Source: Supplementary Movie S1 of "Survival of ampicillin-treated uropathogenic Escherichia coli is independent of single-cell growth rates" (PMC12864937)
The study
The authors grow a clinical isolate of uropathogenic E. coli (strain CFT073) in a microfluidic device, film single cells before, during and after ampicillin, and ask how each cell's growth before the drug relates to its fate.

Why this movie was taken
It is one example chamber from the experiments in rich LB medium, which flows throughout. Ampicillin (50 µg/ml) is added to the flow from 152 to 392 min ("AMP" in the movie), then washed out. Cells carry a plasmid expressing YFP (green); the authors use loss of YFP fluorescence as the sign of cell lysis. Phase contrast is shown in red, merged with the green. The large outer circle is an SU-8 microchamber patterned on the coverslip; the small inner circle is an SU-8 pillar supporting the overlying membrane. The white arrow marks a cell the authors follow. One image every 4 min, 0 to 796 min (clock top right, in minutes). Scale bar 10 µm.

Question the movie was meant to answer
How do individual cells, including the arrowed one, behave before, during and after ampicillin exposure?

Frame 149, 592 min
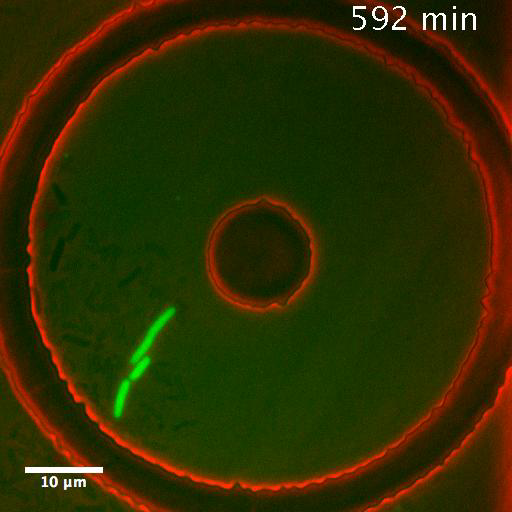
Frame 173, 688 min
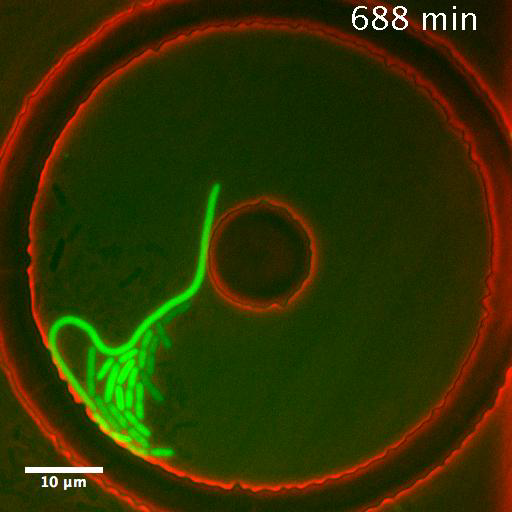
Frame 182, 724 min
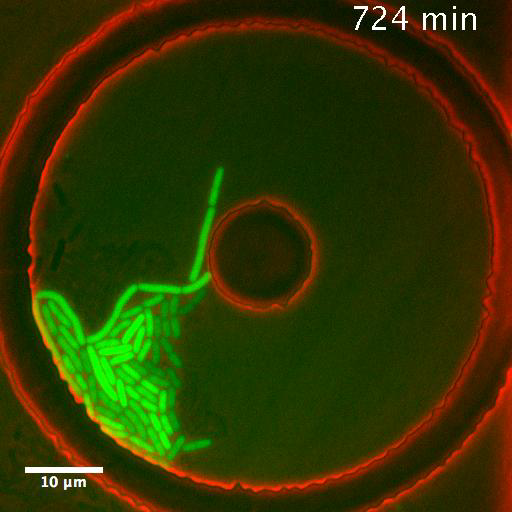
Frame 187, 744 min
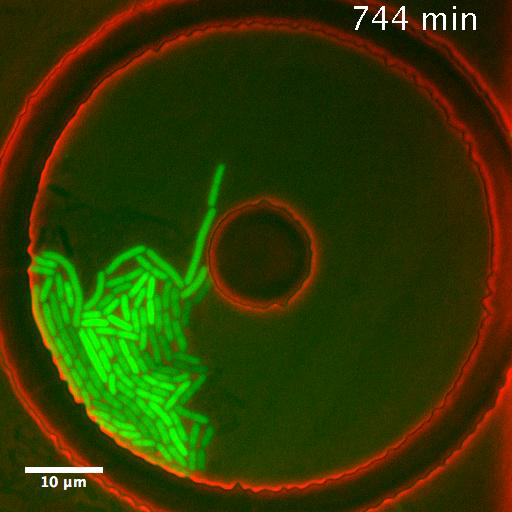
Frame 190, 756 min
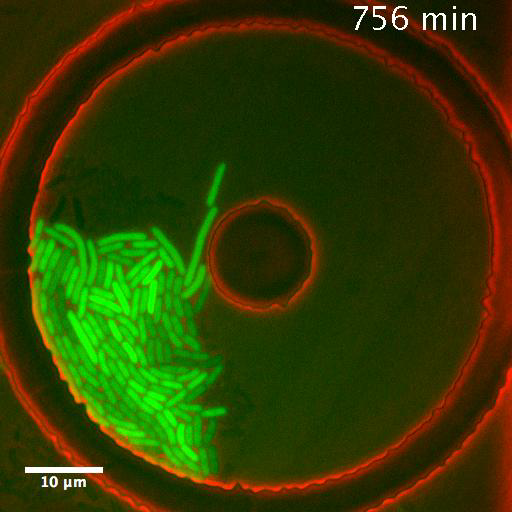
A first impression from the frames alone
Sister cells of one survivor recover differently: one divides normally, the other makes a ~50 µm filament and later divides. Seen: two similar-length daughters separate by about 552 min. The lower one divides again by about 580 min and founds a normally dividing branch. The upper one grows smooth without visible septa to about 50 µm, then splits at several sites from about 696-708 min. Elongation therefore recovered in both, but septation in only one. Inference: something that blocks division (SulA, damaged DNA, acylated PBP3, aggregates) was unequally inherited at the first post-drug division.

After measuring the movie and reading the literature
Survivor's two daughters: one divides, one becomes filament
In one of four first-division sister pairs examined after ampicillin washout, two daughters of near-equal size lengthened at a similar early rate, but one divided on schedule while the other went about 140-150 minutes without dividing, reached at least 48 µm, and then split into pieces that kept growing.

The observation holds for one sister pair, 1 of 4 scorable first-division pairs in LB. The cause is untested: no movie carries SOS, FtsZ, DNA or PBP markers, and one pair cannot show inheritance.

After a long lag the survivor forms a septum at 552 min, 4.2 µm along an 8.9 µm pair, so the daughters start near 4.2 and 4.7 µm. The lower daughter begins its next septum at 580 min, clear by 584-588 min, and founds a branch of short rods. The upper daughter lengthens: 9.2 µm at 596 min, 24.1 at 636, 41.9 at 668, about 48 by 700. The last values are lower limits, because one end lies under other cells. Over 596-652 min it doubles every 30 min, against about 35 min for the lower branch by area. After 652 min its measured doubling slows to 88 min, probably because the end is hidden, though true slowing is not excluded.

It does not look like a chain of cells. The test that finds the known septa finds none at 596-636 min. Isolated dips at 644-684 min do not persist and I read them as contact or trace error. Real septa appear at about 692-700 min, and by 712 min they lie about 9 µm apart; the fragments go on dividing. Confinement is not the trigger, as the filament was already 20-24 µm long before meeting the pillar.

The other LB pairs count against generality: sisters in S2, S3 and S5 redivide within roughly 8, 12 and 24 min of each other. S2 has a milder lag in one later lineage. S6 and S16 were not scored for sisters, and S16, another strain, filaments before the drug.

The likely reading is a reversible block on division in one daughter after ampicillin injury. Whether it was unequally inherited or arose after birth cannot be told. Evenly spaced release at several sites fits relief of a cell-wide inhibitor; this is inference.

The paper shows the chamber in Fig. 1a without comment, and Fig. 2a plots some first daughters unequal in size. Its text, as searched, does not compare sisters' division. Fig. S2 could not be opened.

The nearest paper, PMC10090945, already reports uneven partitioning after ampicillin; PMC12074638 reports reversible filamentation. What remains new is that the affected sister elongates at a similar early rate and later yields growing cells: a clear new example of a known kind.

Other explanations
1. Block arising by chance in one daughter after birth, not inherited: ~30%; cannot be separated from unequal inheritance here.
2. Chain of already divided cells: ~4%. Against: no septa at 596-636 min by a test that finds the known septa at 552 and 584-588 min. Weakening: non-persistent dips at 644-684 min.
3. Mechanical confinement as trigger: ~5%. Against: division was already missed and length ~20-24 µm before the tip met the pillar near 636 min. Later bending may affect where it splits.
4. Residual ampicillin as sole cause: ~5%. Against: the touching sister divides normally.
5. Background filamentation unrelated to the drug: ~15%. No comparable filament seen before the drug in S1, S2 or S3 sheets, but not counted systematically; EHEC in S16 filaments before the drug, a different strain.
6. Tracking error or spliced frames: ~1%.

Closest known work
PMC10090945 (nearest; passages opened): ampicillin persisters partition into viable normally growing and damaged slow-growing cells; norfloxacin persisters filament under SOS; includes an E. coli UTI isolate. Same: unequal fates within one survivor's progeny. Left as new: here the affected daughter is smooth, elongates at a similar early rate and later gives growing cells.
PMC12074638 (passages opened): growing E. coli persisters in a similar microchamber; post-ampicillin filaments in M9, contrasted with LB, give normal-sized progeny by unequal division; CPFX survivors filament and recover. Same: reversible filamentation. Different: LB, after a first division, with a dividing sister; no sister comparison found in the passages read.
PMC10583663 (passages opened): meropenem persisters recover by blebbing, vesiculation or scission, some daughters abortive.
PMC6414640 (abstract only): ofloxacin persisters filament with SOS before returning to normal.

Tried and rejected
Connected-component length merged the filament with neighbours. The first ridge trace failed at 660 min. The profile in a check included the scale bar. All were replaced by a check. Chain-of-cells and confinement-first explanations were tested and disfavoured. The late slowing (doubling time 88 min) is not interpreted because the end is hidden.

